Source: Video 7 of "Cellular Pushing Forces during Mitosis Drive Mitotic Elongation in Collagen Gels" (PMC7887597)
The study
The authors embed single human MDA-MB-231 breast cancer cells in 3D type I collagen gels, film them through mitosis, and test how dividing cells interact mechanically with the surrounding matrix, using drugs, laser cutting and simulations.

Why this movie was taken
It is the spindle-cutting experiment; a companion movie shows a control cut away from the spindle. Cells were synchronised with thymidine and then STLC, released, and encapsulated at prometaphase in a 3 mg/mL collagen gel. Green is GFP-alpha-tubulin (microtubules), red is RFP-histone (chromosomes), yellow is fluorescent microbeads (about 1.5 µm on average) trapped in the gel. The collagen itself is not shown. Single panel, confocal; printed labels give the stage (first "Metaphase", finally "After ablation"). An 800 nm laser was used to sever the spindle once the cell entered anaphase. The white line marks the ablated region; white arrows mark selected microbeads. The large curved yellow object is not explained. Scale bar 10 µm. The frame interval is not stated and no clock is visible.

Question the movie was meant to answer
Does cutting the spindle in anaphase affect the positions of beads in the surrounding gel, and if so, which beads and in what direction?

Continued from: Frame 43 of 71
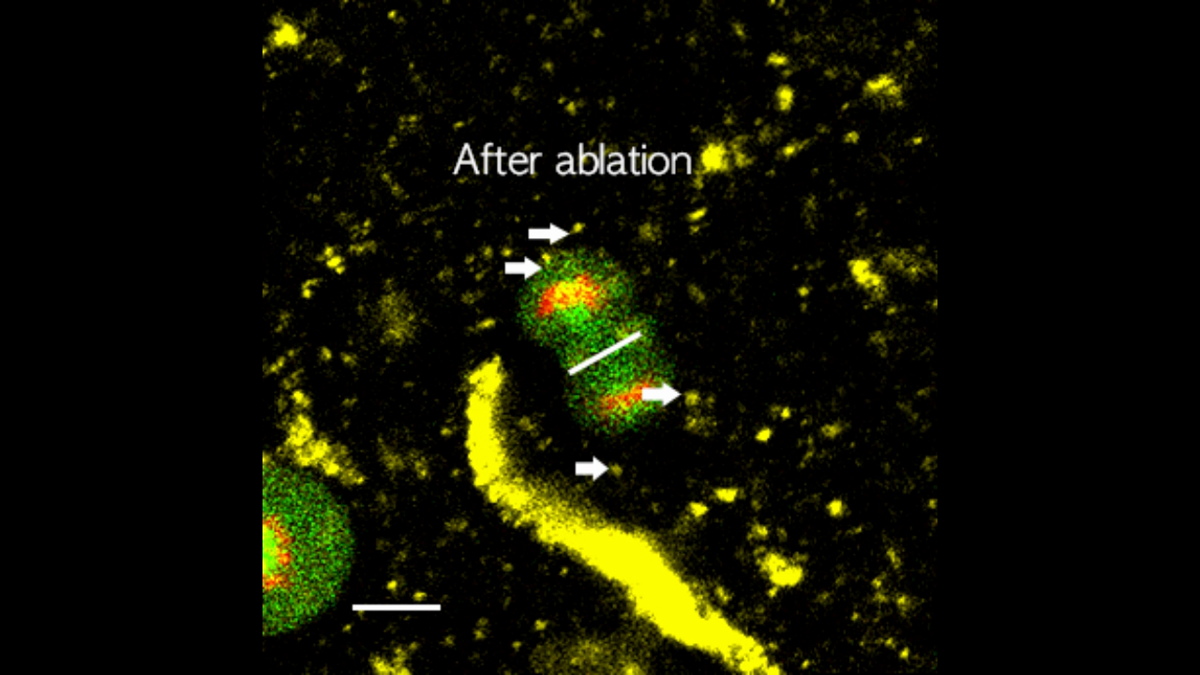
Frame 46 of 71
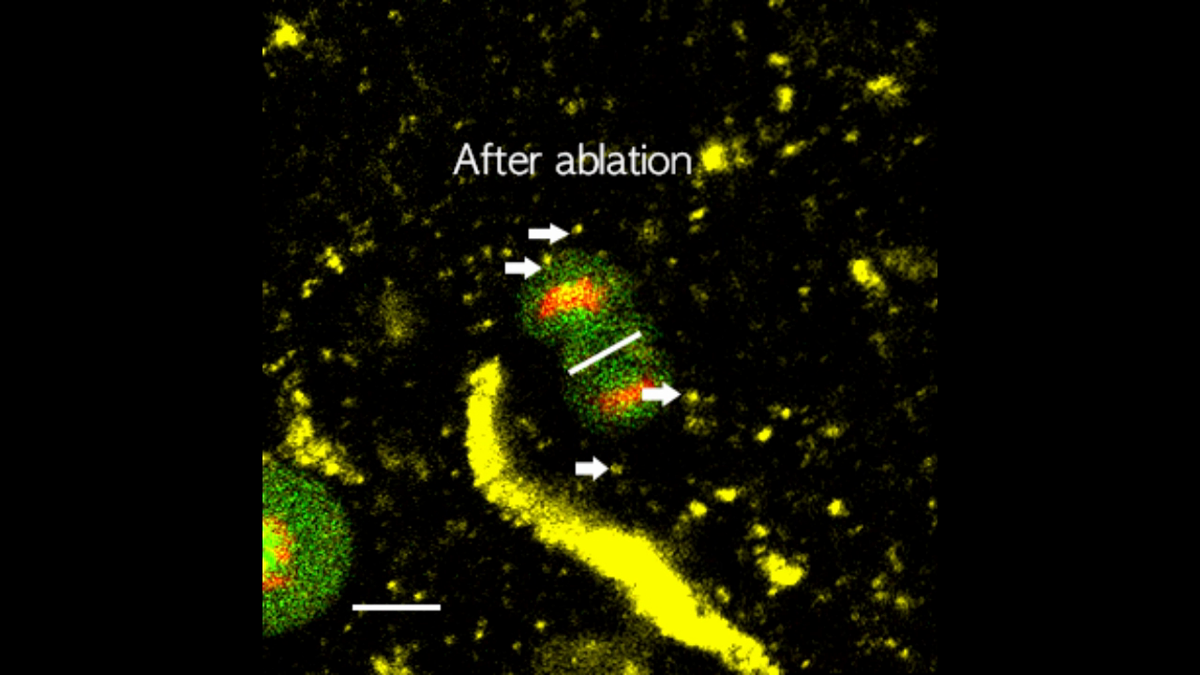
The gel now relaxes in two directions: inward beyond the poles and outward beside the cell, each undoing its anaphase displacement. The bead touching the upper pole moves in by about 0.2 µm more and the farther upper bead by about 0.15 µm; the two lower arrowed beads shift by less than 0.1 µm, near the resolution limit, while distant beads stay put. At the same time, unmarked beads along one flank, which anaphase had drawn toward the cell, move away from it by about 0.2 µm.

That pairing matters. A cell that was simply deflating would draw in beads all round, whereas loss of a load along the division axis should let the poles retreat and the flanks spread. Relaxation of the narrowed waist could contribute to the outward part.

The chromatid sets fall back to about 12.7 µm apart, both moving by 0.2 to 0.3 µm. RFP-histone brightness hardly changes in either set, so tilting or refocusing is unlikely to explain this. GFP-tubulin beside the chromatids is more diffuse again, and no midzone is rebuilding.

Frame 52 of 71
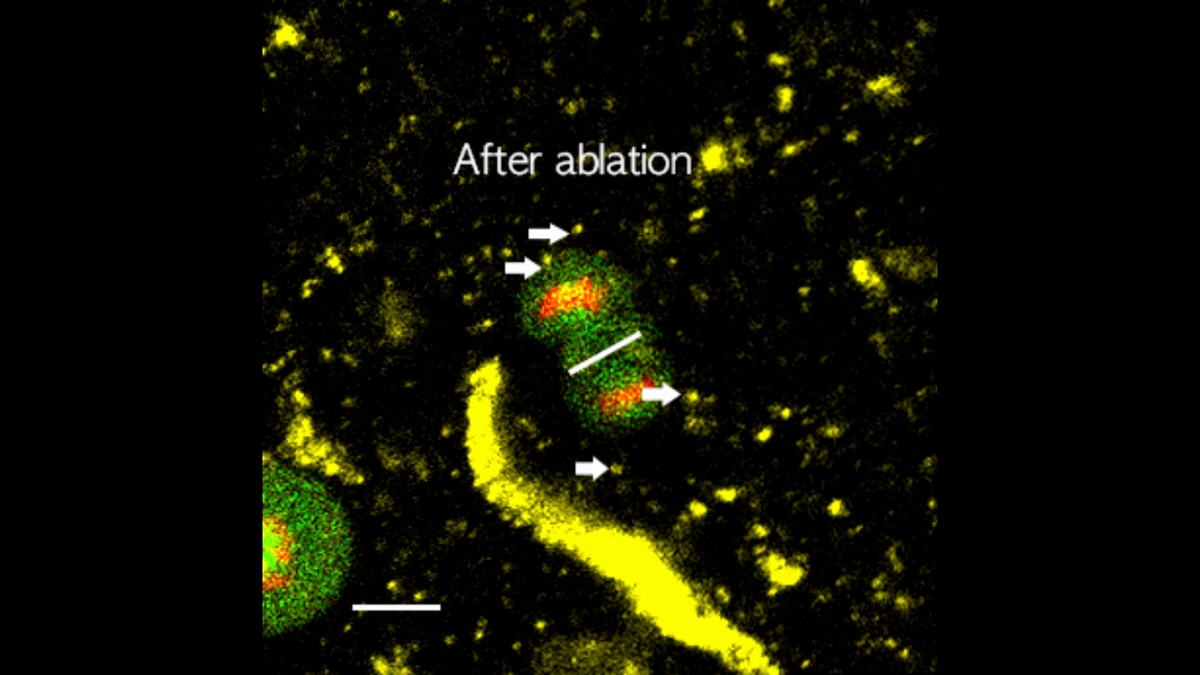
The cell and gel show no further response: chromatid spacing, diffuse tubulin, the shallow waist and all four arrowed beads match the previous image down to the fine grain. This is almost certainly the same post-ablation image held on screen, so it does not show that recoil has ended.

So far the bead touching the upper pole has regained nearly 0.5 µm of the 1.2 µm or so it was pushed out in anaphase, and the other three arrowed beads about 0.15 to 0.25 µm of roughly 0.5 µm. The gel's recovery is thus partial but shared around both ends of the cell, including the bead beside the lower half. The cell is still elongated, so its cortex and cytoplasm may be keeping part of the load on the collagen. Collagen gels can also deform plastically as weak fibre contacts slip, which would leave beads displaced even after the load is gone.

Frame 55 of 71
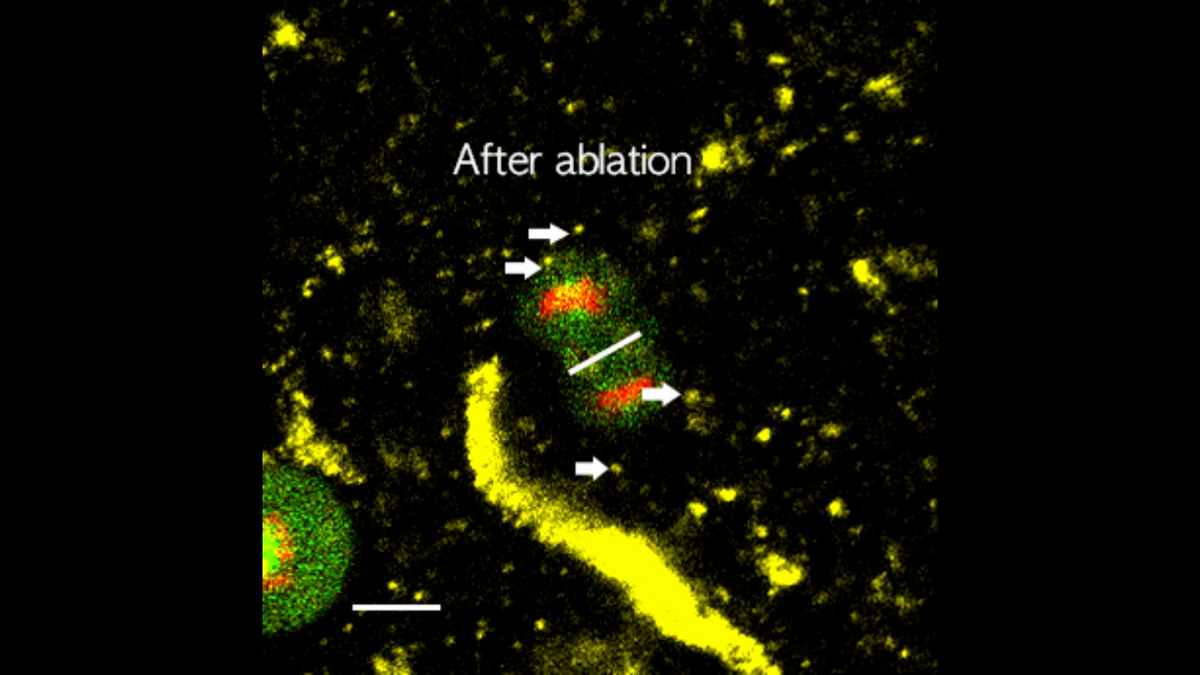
The gel keeps relaxing while the half-spindles fall back more slowly. The chromatid sets are about 12.4 µm apart, mainly because the lower set moved roughly 0.2 µm toward the cut. The bead touching the upper pole shifts inward by about 0.15 µm and the other arrowed beads by less than 0.1 µm each, steps that count only because their direction repeats. Beads on both flanks are now moving away from the cell, by about 0.1 µm in most cases, again reversing their anaphase displacement.

The waist has broadened from about 10.5 µm before the cut to roughly 12 µm, so the furrow is relaxing rather than taking over. Its cortex may have been damaged by the cut, or it may have lost signals from the midzone.

GFP-tubulin across this cell is now about half its pre-cut level, in cytoplasm as well as spindle, with no loss in the neighbour and little change in the cell's own RFP-histone. Depolymerisation alone should return tubulin to the cytoplasm, so bleaching or leakage through a wound is likely. A leaking cell could shrink, but the outward flank beads argue against uniform shrinkage as the cause of the recoil.

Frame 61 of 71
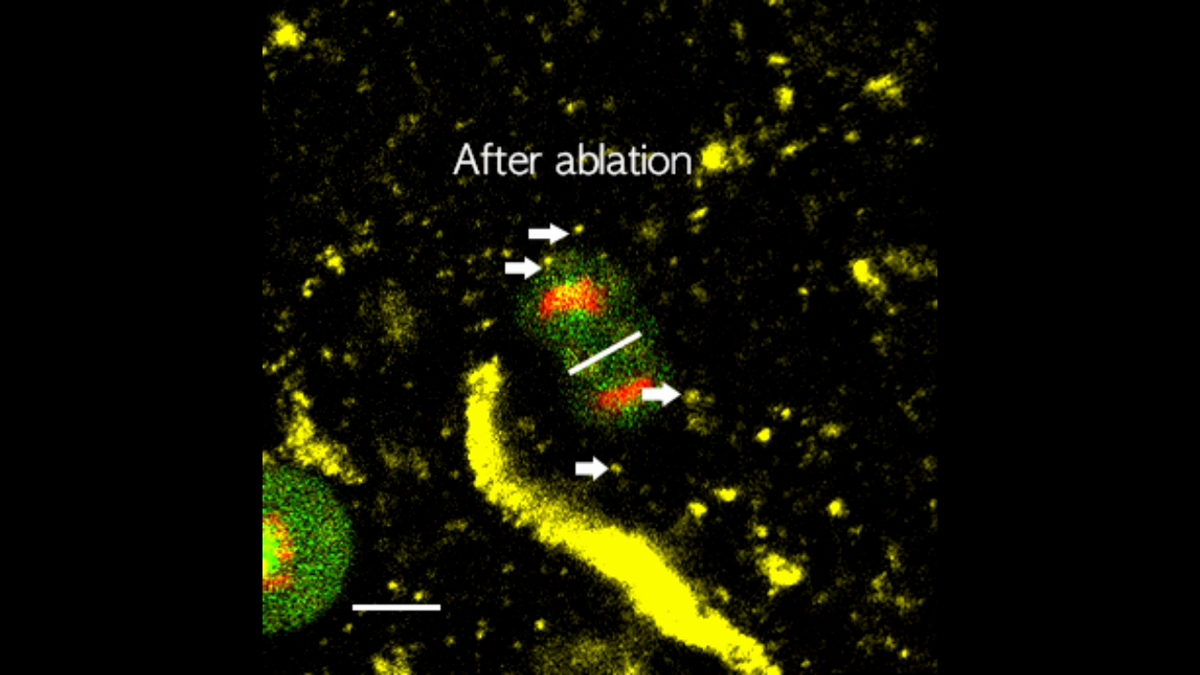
The cell and gel show no further response: chromatid spacing, the faint diffuse tubulin, the barely indented waist and all four arrowed beads match the previous image down to the fine grain. This is almost certainly the same post-ablation image held on screen, so it does not show that the recoil has stopped.

The chromatid sets are now about 12.5 µm apart, against roughly 14 µm before the cut, a larger change than any bead shift. Still, chromatids falling back shows only that the half-spindles are no longer held apart; the spindle's push on the matrix has to be judged from the beads beyond the poles. Those moved the same way, by 0.25 to 0.6 µm in total, while flank beads moved the opposite way. That pattern suits the loss of an axial load better than general shrinkage. A damaged waist cortex could also let the cell slacken, so the companion cut away from the spindle is a useful comparison, though it does not cross the waist in the same way.

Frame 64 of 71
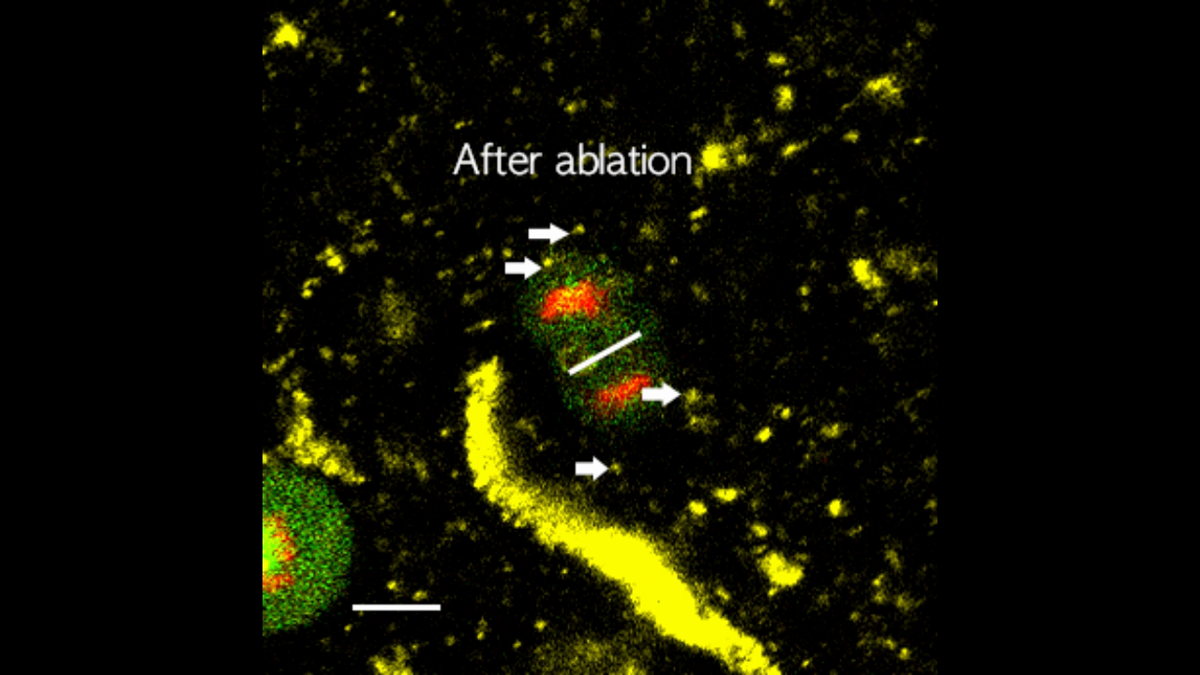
The half-spindles keep collapsing toward each other from both sides. Each chromatid set moves about 0.3 µm toward the cut, leaving them roughly 11.8 µm apart. Nothing appears to be holding them apart: GFP-tubulin has dimmed further throughout the cell, without loss in the neighbouring cell, and no midzone is rebuilding.

The gel responds less than the chromosomes. The bead touching the upper pole and the lower one edge inward by about 0.1 µm; the farther upper bead and the one beside the lower half stay within resolution. Flank beads hold their outward shift or add slightly to it. The steps at the upper pole are shrinking, as expected of viscoelastic recoil nearing its end, but recovery is not confined to that pole. Cell cortex and plastically rearranged collagen may hold the deformation that remains.

The waist is broad and barely indented, so cortical contraction is still not visibly taking over. The cell's overall length has changed too little to measure reliably, and with tubulin this faint its edge is a weak guide.

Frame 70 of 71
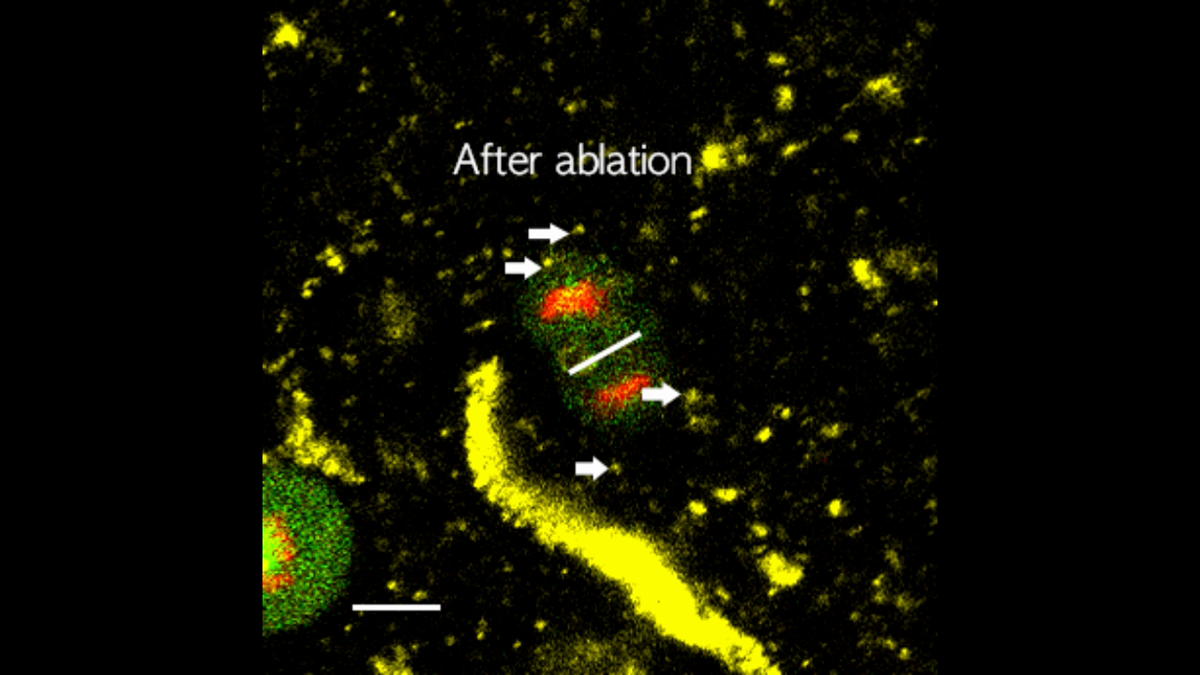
The cell and gel show no further response: chromatid sets about 12 µm apart, faint diffuse tubulin, the barely indented waist and all four arrowed beads match the previous image down to the fine grain. This is almost certainly the last post-ablation image held on screen, so it does not show that recoil has finished.

Over all the images, the bead touching the upper pole has regained about 0.7 µm of the 1.2 µm it was pushed out. The other three, including the one beside the lower half, have each regained about 0.3 µm of roughly 0.5 µm. More than half of the deformation was therefore recovered, and the rest may be plastic or still held by the elongated cell.

Beads beside the cell moved outward by 0.2 to 0.4 µm meanwhile. Inward recoil at both poles with outward recoil at the flanks fits a spindle that had been pushing along its axis. In the companion movie of a cut away from the spindle, chromatids stay about 14 µm apart and nearby beads hold still, which supports this. That cut runs beside the spindle and costs the cell little tubulin, however, so damage to the waist here is not fully controlled for.

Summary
In anaphase, interpolar microtubules hold the half-spindles apart, and a spindle nearly as long as its cell can load the matrix at both ends. This MDA-MB-231 cell begins in metaphase (frames 1–5). By frame 10 its chromatid sets are about 14 µm apart, the cell has lengthened from about 16 to 22 µm, all four arrowed beads have moved outward by about 0.5–1.2 µm, and beads beside the cell have been drawn in. At the cut (frame 19), GFP-tubulin drops in a midzone gap while the beads stay put. Tubulin then fades through the whole cell (from frame 28), to well under half, while its RFP-histone and the neighbouring cell hold steady, so bleaching or leakage adds to microtubule loss. From frame 37 the chromatid sets fall back, reaching about 12 µm apart by frame 64. Gel near both poles follows inward, and from frame 46 gel at the flanks moves back outward. The waist broadens rather than deepening, and the cell's length barely changes. Only eight images are distinct and no clock is shown, so frame numbers give order, not rates.

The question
Yes for this cell. After the cut, beads around both poles move inward, toward the cell, reversing their anaphase displacement. The bead touching the upper pole regains about 0.7 of 1.2 µm; the other three arrowed beads, including the one beside the lower half, each regain about 0.3 of roughly 0.5 µm. Unmarked beads on the flanks do the opposite, moving outward by 0.2–0.4 µm. Distant beads scatter by less than 0.1 µm without a trend, so this is not drift. Frames 1, 10 and 19 show the push and reference state; frames 37, 46, 55 and 64 show the return. Inward at the poles and outward at the flanks fits loss of a push along the spindle axis and does not fit simple shrinkage. In the companion movie, cut away from the spindle, chromatids stay about 14 µm apart and beads near the cell hold still. The cause is still not certain: single steps are near resolution, each movie shows one cell, and the control cut, parallel to the spindle at one side, does not reproduce a cut across the waist.

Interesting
1. The chromatid sets fall back by about 2 µm, more than any bead moves. Midzone sliding, known to drive elongation in other human cells (PMC8098747), may be holding the half-spindles apart against an elastic or contractile cell, unlike cells in which the midzone mainly resists cortical pulling (PMC5192431). The fall-back is certain, its cause less so. Labelling the centrosomes, and inhibiting dynein or myosin II before cutting, would test it.

2. The waist broadens while tubulin fades from cytoplasm and spindle alike. The cut may remove midzone signals that sustain RhoA, damage the equatorial cortex, or make the cell leak. In the control, tubulin falls by only about a tenth. Confidence is moderate for the furrow's failure and low for the cause. A RhoA or myosin reporter, a membrane-impermeant dye and a cut restricted to the cortex would separate these.

3. The flank beads return outward, beginning an image later than the pole beads move in. Relaxing furrow tension and the sideways spread of an unloaded cell would both do this. Confidence is good for the direction and low for the cause and delay. Cutting only the equatorial cortex, with bead tracking in three dimensions, would test it.

